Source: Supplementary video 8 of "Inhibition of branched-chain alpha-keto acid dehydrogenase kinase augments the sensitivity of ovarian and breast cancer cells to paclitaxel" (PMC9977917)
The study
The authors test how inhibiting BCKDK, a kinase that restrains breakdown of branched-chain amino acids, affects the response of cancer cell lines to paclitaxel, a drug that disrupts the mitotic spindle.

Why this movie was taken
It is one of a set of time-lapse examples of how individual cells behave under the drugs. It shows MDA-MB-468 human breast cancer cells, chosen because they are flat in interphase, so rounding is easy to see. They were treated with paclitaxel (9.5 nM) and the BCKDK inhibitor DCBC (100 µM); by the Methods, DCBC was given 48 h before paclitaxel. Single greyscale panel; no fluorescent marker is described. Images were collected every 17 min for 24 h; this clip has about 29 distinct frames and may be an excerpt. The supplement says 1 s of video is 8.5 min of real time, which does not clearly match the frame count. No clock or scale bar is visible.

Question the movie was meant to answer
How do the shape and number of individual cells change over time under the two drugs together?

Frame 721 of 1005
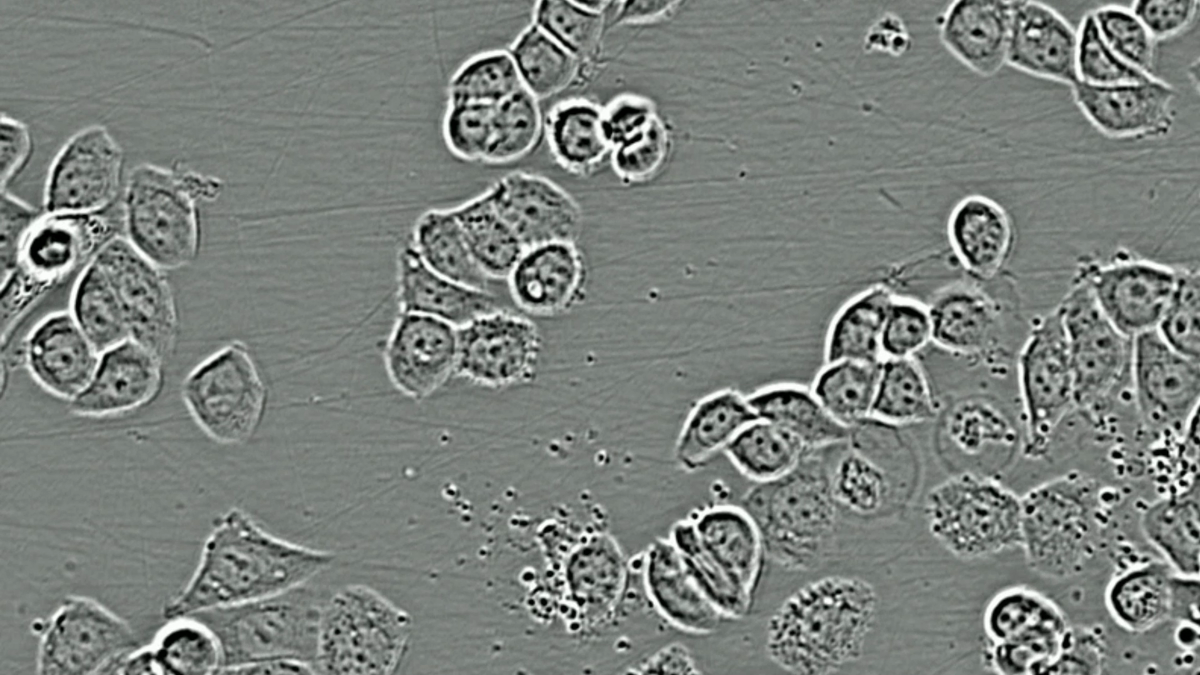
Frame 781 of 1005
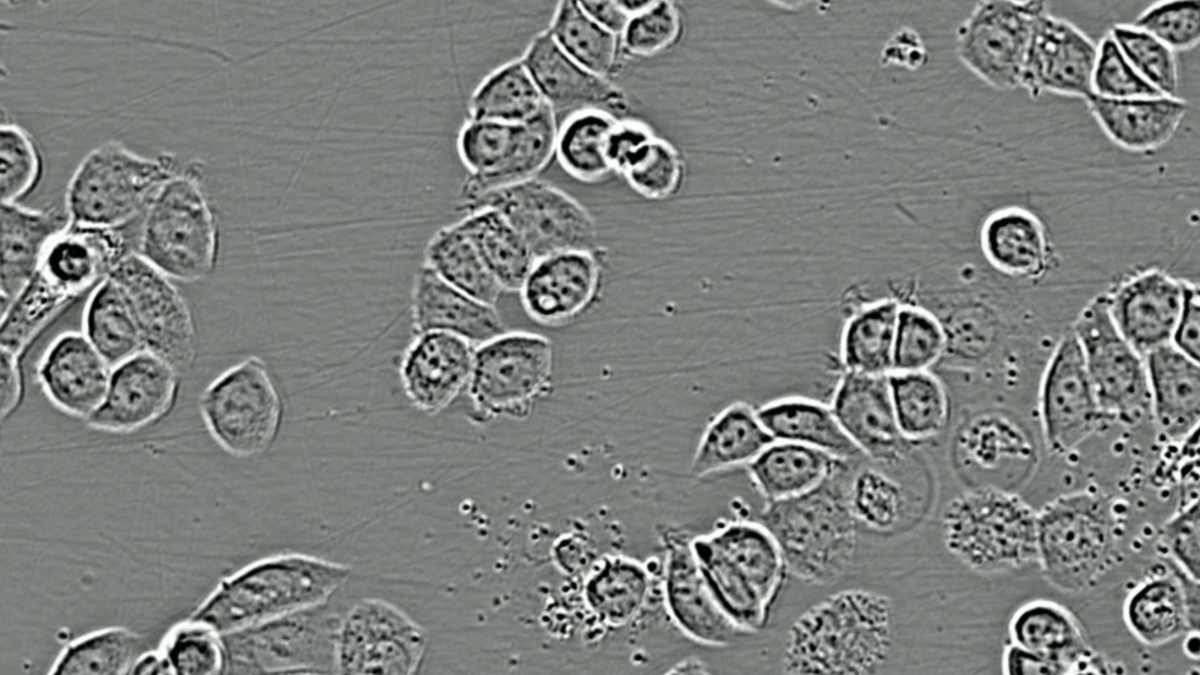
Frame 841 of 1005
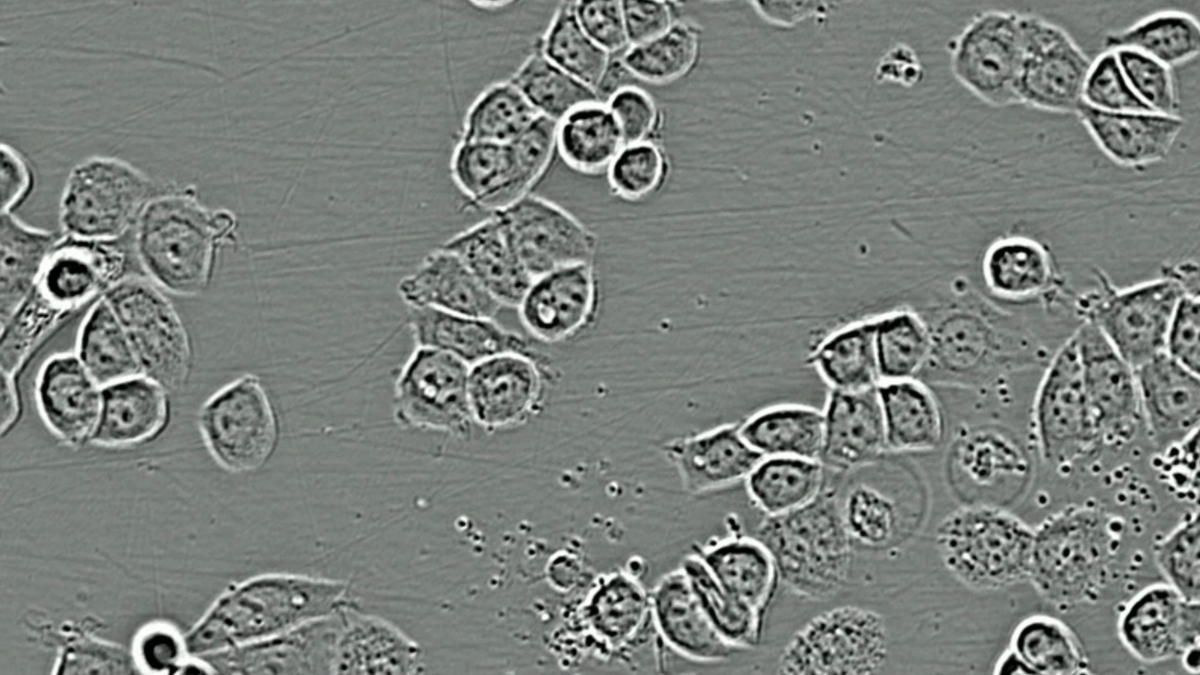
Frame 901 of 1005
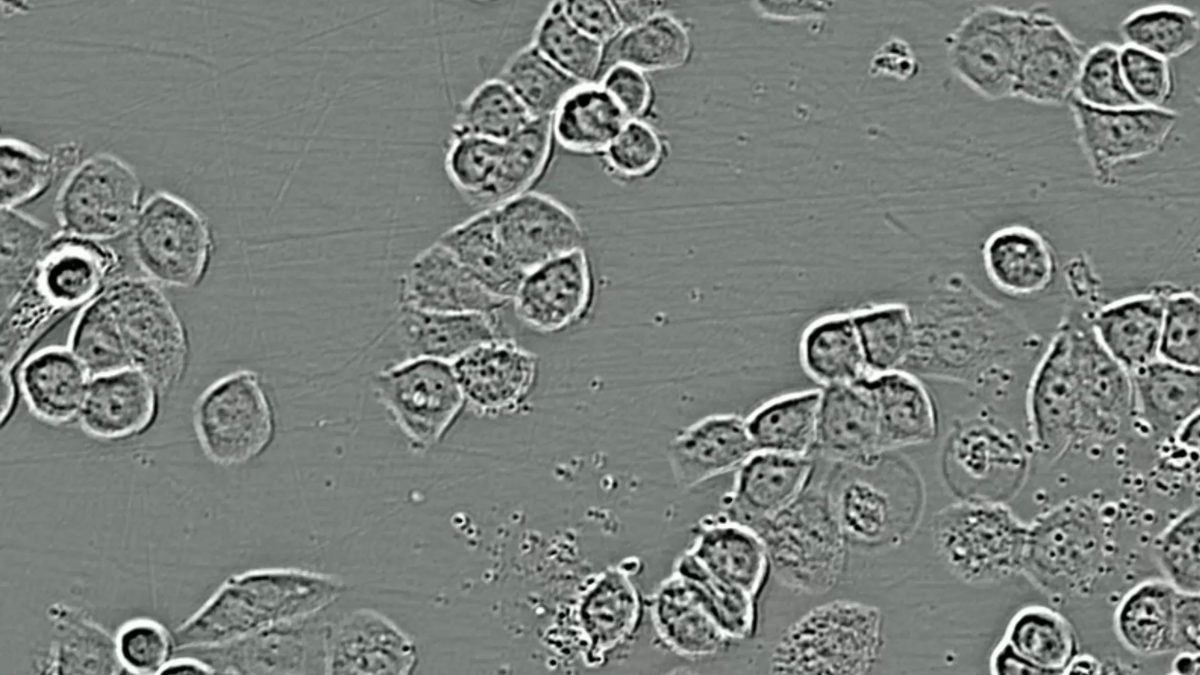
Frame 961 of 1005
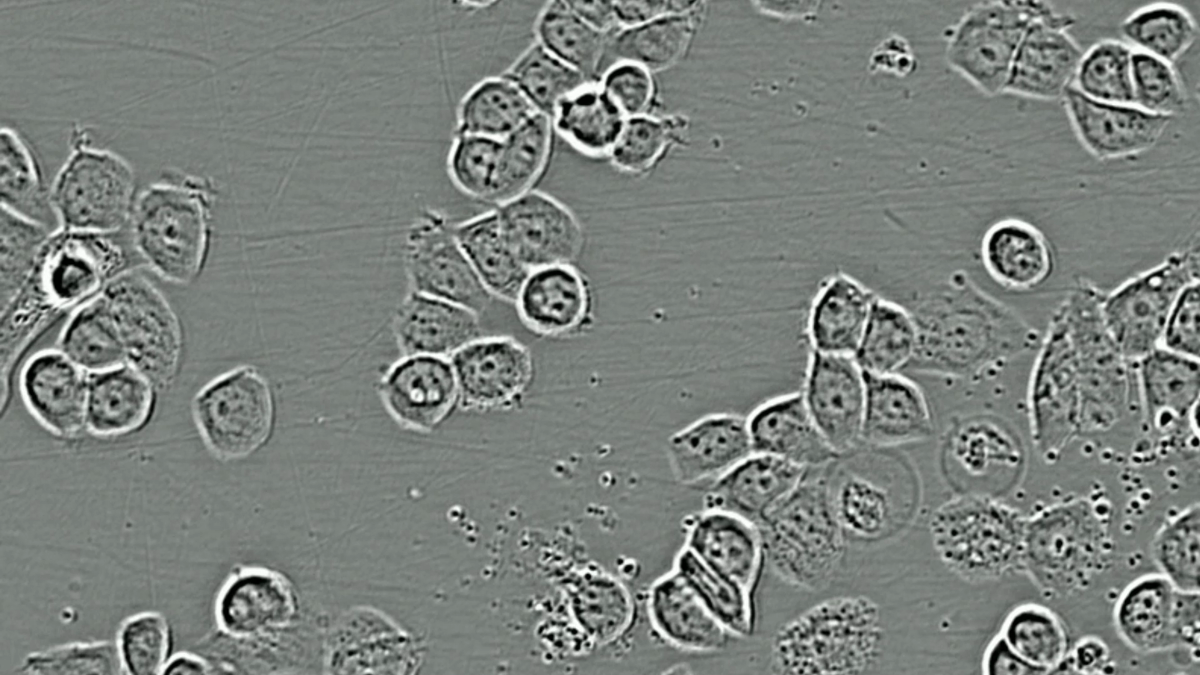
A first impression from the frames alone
A cell round for about 3 h thins beyond its neighbours until it nearly loses contrast. The frames show a moderately thin cell at 721, then a pale disc, then by 901-961 a broad sheet with a faint nucleus, nucleolus-like spots and long straight edges. Neighbouring cells stay thick and bright-rimmed. Re-spreading after mitosis is normal, but thinning well past the neighbours is notable. Inference: it could reflect altered cortical tension or volume, a polyploid or senescent-like state, or early membrane failure that flattens the cell. It does not match the round rim and shrunken core of the ghosts.

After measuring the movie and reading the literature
A rounded cancer cell re-spreads unusually thin
One drug-treated breast cancer cell that had been ball-shaped for about three hours flattened within 17 minutes into a faint, wide, probably living sheet, and one cell in a second movie did much the same.

One cell that had been ball-shaped beside the right-hand cluster flattened abruptly and became the faintest and widest of the 8 cells outlined. What this cannot show comes first: no height, membrane, DNA or senescence signal exists, so the cause and the cell's survival are untested.

The fading is real. The movie has 17 exposures 17 min apart, each held for 60 file frames. A ball is present in all 12 exposures before frame 721 and is flat in the next. Box contrast falls from SD 75.7 to 20.2, ending at 24.6, where empty background gives 4-6. In the last exposure its outline is about 6900 px against 4700-5200 px for five other flat cells, with SD 23.4 against 30-42. Against uniqueness, other pale cells are there from the start, one flat cell reaches box SD 26.9, and some have lower contrast at their core. It is the end of a range.

Is it dying? Probably not. Two round-rimmed ghosts keep nearly the same texture between exposures (correlation 0.93-0.99), while the target (0.51-0.73) changes as much as other flat cells. It shows a nuclear outline and nucleolus-like spots. A leak is not excluded, since only about 68 min follow and a slowly dying cell could also score low.

One cell in 1 of 5 other movies does much the same. In the 'reversed cytokinesis' movie a ball becomes an equally pale sheet in one interval and persists about 2.6 h. Its edges look clearer later, but its fixed-box contrast does not rise (SD 24.9 to 23.1), so recovery is not shown. A slower multinucleate event occurs in a third movie. None was noticed in the paclitaxel-only movie, from sampled views.

The authors score rounded-then-flattened cells as a small class for this line and drug pair and read them as escape from mitotic arrest, without describing thinness in what I opened. Enlarged or flat cells after paclitaxel combinations are known. The nearest paper is the source itself; only the degree and speed of thinning in 2 cells is left. One caution stands as inference: a single smooth nucleus is not what slippage with paclitaxel plus Aurora B inhibition usually gives, and interphase cells can round on losing adhesion. Whether this ball was mitotic cannot be told. A chromatin label with a membrane dye would decide.

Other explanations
1. Early membrane failure or lysis (about 15%). For: sudden contrast loss, dying cells nearby, only about 68 min seen afterwards, no dye. Against: changing texture, sheet wider than the ball, no debris shower as in MOESM14, and the MOESM13 cell persisting 2.6 h.
2. Polyploid or senescent-like state as the cause (about 15%, untested). For: outline about 1.3-1.5x five other flat cells. Against: spreading itself enlarges area, and the change takes minutes to an hour, too early to call senescence.
3. A daughter of a division hidden by overlap (about 10%). For: a bright bar splits the ball at f211-f391. Against: no net gain in cells; one ball later.
4. Floating ball left and an existing pale cell was uncovered (about 5%): none visible at that site at f691.
5. Focus or processing artefact (under 3%): neighbours stay sharp.
These overlap and need not sum to one; 2 and 3 are compatible with live re-spreading.

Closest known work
PMC9977917 (source, opened): the nearest. Same rounded-then-flattened class; how thin the cell becomes is not described.
PMC5711930 (opened, passages): Aurora B inhibition plus paclitaxel gives slippage, enlarged cells with multiple or micronuclei, later senescence. Differs: one apparent nucleus here, followed about an hour.
PMC4538879 (opened, passages): flat, beta-galactosidase-positive cells after paclitaxel with FOXM1 or KIF20A loss; a senescence-stain endpoint, not a time-lapse of one cell.
PMC10165398 (opened, passages): interphase cells can round on losing adhesion, and detached cells re-spread; HeLa with artificial detachment.
PMC10104879, PMC9106588 (abstracts only): adhesion falls in mitosis.
Left as new: only the degree and speed of thinning in 2 cells.

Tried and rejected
Local-variance segmentation of the sheet failed: its threshold moved with neighbouring cells, so hand outlines were used. Nuclear size was not compared because nuclear edges are unclear in thick cells. Staging the ball from its interior was abandoned: it is saturated and overlaps neighbours. Partial recovery of contrast in MOESM13 was claimed first and is withdrawn: fixed-box SD stayed flat. Texture correlation separates the target from static ghosts but not from other pale cells. Five literature searches were made.

